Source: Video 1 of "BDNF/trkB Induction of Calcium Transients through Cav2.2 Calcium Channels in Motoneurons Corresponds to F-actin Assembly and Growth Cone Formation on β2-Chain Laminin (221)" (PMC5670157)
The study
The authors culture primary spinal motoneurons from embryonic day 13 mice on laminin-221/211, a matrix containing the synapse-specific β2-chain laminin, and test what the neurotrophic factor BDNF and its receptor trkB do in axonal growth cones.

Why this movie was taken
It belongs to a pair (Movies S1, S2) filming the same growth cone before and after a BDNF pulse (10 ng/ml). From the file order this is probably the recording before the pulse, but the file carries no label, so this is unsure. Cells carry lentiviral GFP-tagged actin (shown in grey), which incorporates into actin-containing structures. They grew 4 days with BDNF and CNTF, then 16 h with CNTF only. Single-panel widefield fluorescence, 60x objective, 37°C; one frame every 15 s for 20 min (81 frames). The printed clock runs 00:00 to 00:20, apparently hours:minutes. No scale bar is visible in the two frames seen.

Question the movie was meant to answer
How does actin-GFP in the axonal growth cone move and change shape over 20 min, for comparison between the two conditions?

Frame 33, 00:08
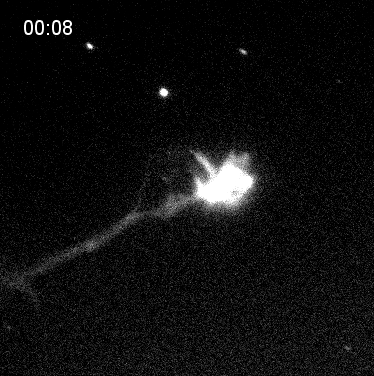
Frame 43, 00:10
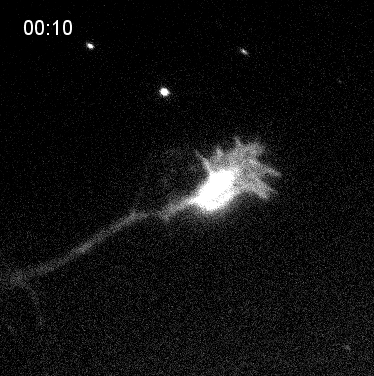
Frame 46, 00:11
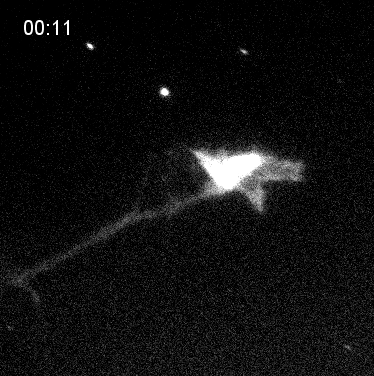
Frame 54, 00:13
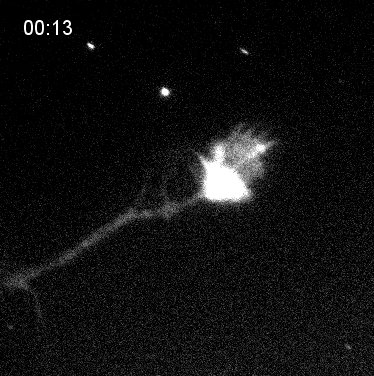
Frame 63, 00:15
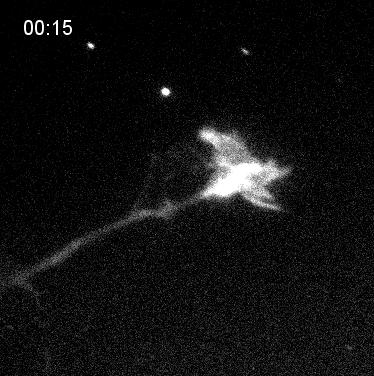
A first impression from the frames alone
One substrate point is used as an anchor again and again, with outward excursions that return to it. The process tip sits at nearly the same place from about 28-30 through 55, lengthens outward at 58-62, and is lost as a separate process at 63. A spike is back at that point by 65-70, shoots outward again along a similar line at 74-78, and ends at the same resting point at 81. The notes treat holding, loss and club-ended spike as separate events; together they look like one remembered site with two excursions. Most other lobes and spikes last a minute or less. A durable integrin adhesion, a membrane remnant joined to the sheet, or a local laminin deposit could store the position. This choice is inference.

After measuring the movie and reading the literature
A nerve-tip spike keeps returning to one spot
On the side of one motor-nerve growth cone, an actin spike rested at the same half-micrometre spot on the dish in half of 54 frames and came back to it after each of three outward moves; why it returns was not tested.

A growth cone explores by throwing out actin-filled lobes and spikes. The first reader noticed one spike on the rear flank of this motoneuron growth cone that seemed to use one point on the dish repeatedly. In this one cell, tracking supports the position; the cause could not be tested, because no adhesion marker or second cell was filmed and no matched quiet-corner comparison was run.

After removing stage drift, I detected protrusion tips in every frame. Between frames 28 and 81 a tip sits within about half a micrometre of one point in 25-27 of 54 frames at three thresholds; no place off this spike's own track exceeds 9 (scale). Flank tips scatter 2.5 px across the spike's line but 9 px along it. The spike is outward at 28-30, rests at 31-56, runs out 1.9 um by frame 59, disappears at 63-64, is back by 65, runs out 3.8 um by frame 77, and is back at 81. That is three returns; the last is a single final frame, missed at the highest threshold. Whether it is one spike or several is unknown.

The second movie is the same growth cone after BDNF, aligned within 0.2 px. A spike crosses the same point, shoots out at 15-21 and is back at 24-28. But the site scores only 8-20 of 80 frames, a front site scores 20-26, and use largely ends after frame 34. So this repeat is partial and not independent.

A faint sheet beside the neck is the strongest clue. Its outer edge is nearly fixed from frames 13-18 to the end of the second film in four of five columns, and it covers the site when no spike is present. I infer a residual lamella within which an actin rib is rebuilt. But the sheet extends about 1.3 um beyond the resting point, and persists while the site is abandoned, so it does not explain the stopping point. A discrete adhesion is possible. So is simple geometry: the rear corner of a slow growth cone is naturally quiet, and when the whole cone is quiet, front tips cluster too. 'Anchor' and 'memory' are interpretations, not results.

The source paper uses these films only to show slower actin movement after BDNF, with a kymograph toward the front; Fig. 7E shows the spike without comment. The nearest known work is re-extension of myosin-X filopodia from nascent adhesions, with changed direction; adhesions maturing beneath cycling lamellipodia and filopodia stabilised on laminin ridges are related. What is left as new is the same-line return to one point in one growth cone: a new case of a known kind.

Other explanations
1. Ordinary geometry of a slow growth cone, about 0.3. The rear corner, where the concave neck edge meets the growth cone, hardly moves, so any spike from it has nearly the same base and tip. For: the concave arc is constant; in Video2, where the body hardly moves (centroid SD 1.4 and 2.7 px), front tips cluster equally or better (20-26 frames at about (266,168)), so clustering alone does not need an anchor. Against: in the main film no site off the spike's track exceeds 9 frames, though this compares a rear corner with an active front.
2. Discrete long-lived adhesion (point contact) at the rest point, about 0.2. For: small spread at rest, return along one line, reuse in Video2. Against: no spot persists there; later abandonment. Not separable here; needs paxillin or integrin imaging.
3. Local laminin clump or topography, about 0.04. For: substrate-fixed position across both films. Against: a fixed feature should still be there when the site is abandoned in Video2; laminin was not imaged.
4. Artefact (drift, rotation, saturation, threshold), about 0.01: drift removed, three thresholds agree, registration sub-pixel.

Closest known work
Nearest: PMC5651867 (opened): myosin-X-induced filopodia extend, retract and extend again from a nascent adhesion at the tip containing integrin-beta1, vinculin and Arp2/3. Same: repeated extension from a site. Differs: overexpressed myosin X, widely changed direction at the second extension, not a growth cone. Left as new: keeping the direction and returning to one rest point inside a stationary sheet, in one motoneuron growth cone.
PMC4167701 (opened): filopodia shaft adhesions mature as lamellipodia cycle around them. Same: fixed adhesions beside repeated protrusion and retraction. Differs: fibroblasts on fibronectin with integrin imaged; no return of a tip to one point in the passages read.
PMC3012734 (opened): growth-cone filopodia aligned on laminin ridges are stabilised for hours while unaligned ones cycle. On plain laminin it reports only unstable filopodia. Differs: patterned ridges, N1E-115 cells.
PMC2910478 (opened): filopodia can be anchored by focal complexes; talin, paxillin and vinculin localise to stationary filopodia. Differs: its 'stationary' is relative to the lamellipodium, not the substrate; B16F1 cells.
PMC3283487 (opened): BDNF increases beta1-integrin clusters, often at filopodial tips, in Xenopus growth cones. Differs: no site-reuse tracking.
PMC6345628, PMC6689027, PMC8456781: abstracts only, filopodia adhesion machinery.
All papers were read as keyword passages, not in full.

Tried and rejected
First registration of Video2 used wrong speck coordinates (residuals 3-5.5 px); redone (0.1-0.2 px). The sheet's corner as resting point: rejected, its edge is about 14 px further out. Stage drift as cause: rejected.
Results against the reading: in Video2 the site scores 20, 14, 11 and 8 of 80 frames at thresholds 40, 50, 60 and 75, while a front site scores 20-26; a spike-ridge test finds a ridge at the site in 50 of 81 main frames but 20 of 80 in Video2, only two of these after frame 34; only half the flank tips lie within 5 px of their median.
Not used: automatic strut tracking jumped between two struts; sheet cross-correlation gave a best shift of 3 px, hardly better than zero (0.836 vs 0.815), so it does not prove zero movement; the automatic blob finder landed elsewhere in the main film.
Not run: matched quiet-corner null; every-frame dwell times for each other individual spike, which the first reader asked for. Sites and sectors were compared instead.
Further literature searches gave no closer case.

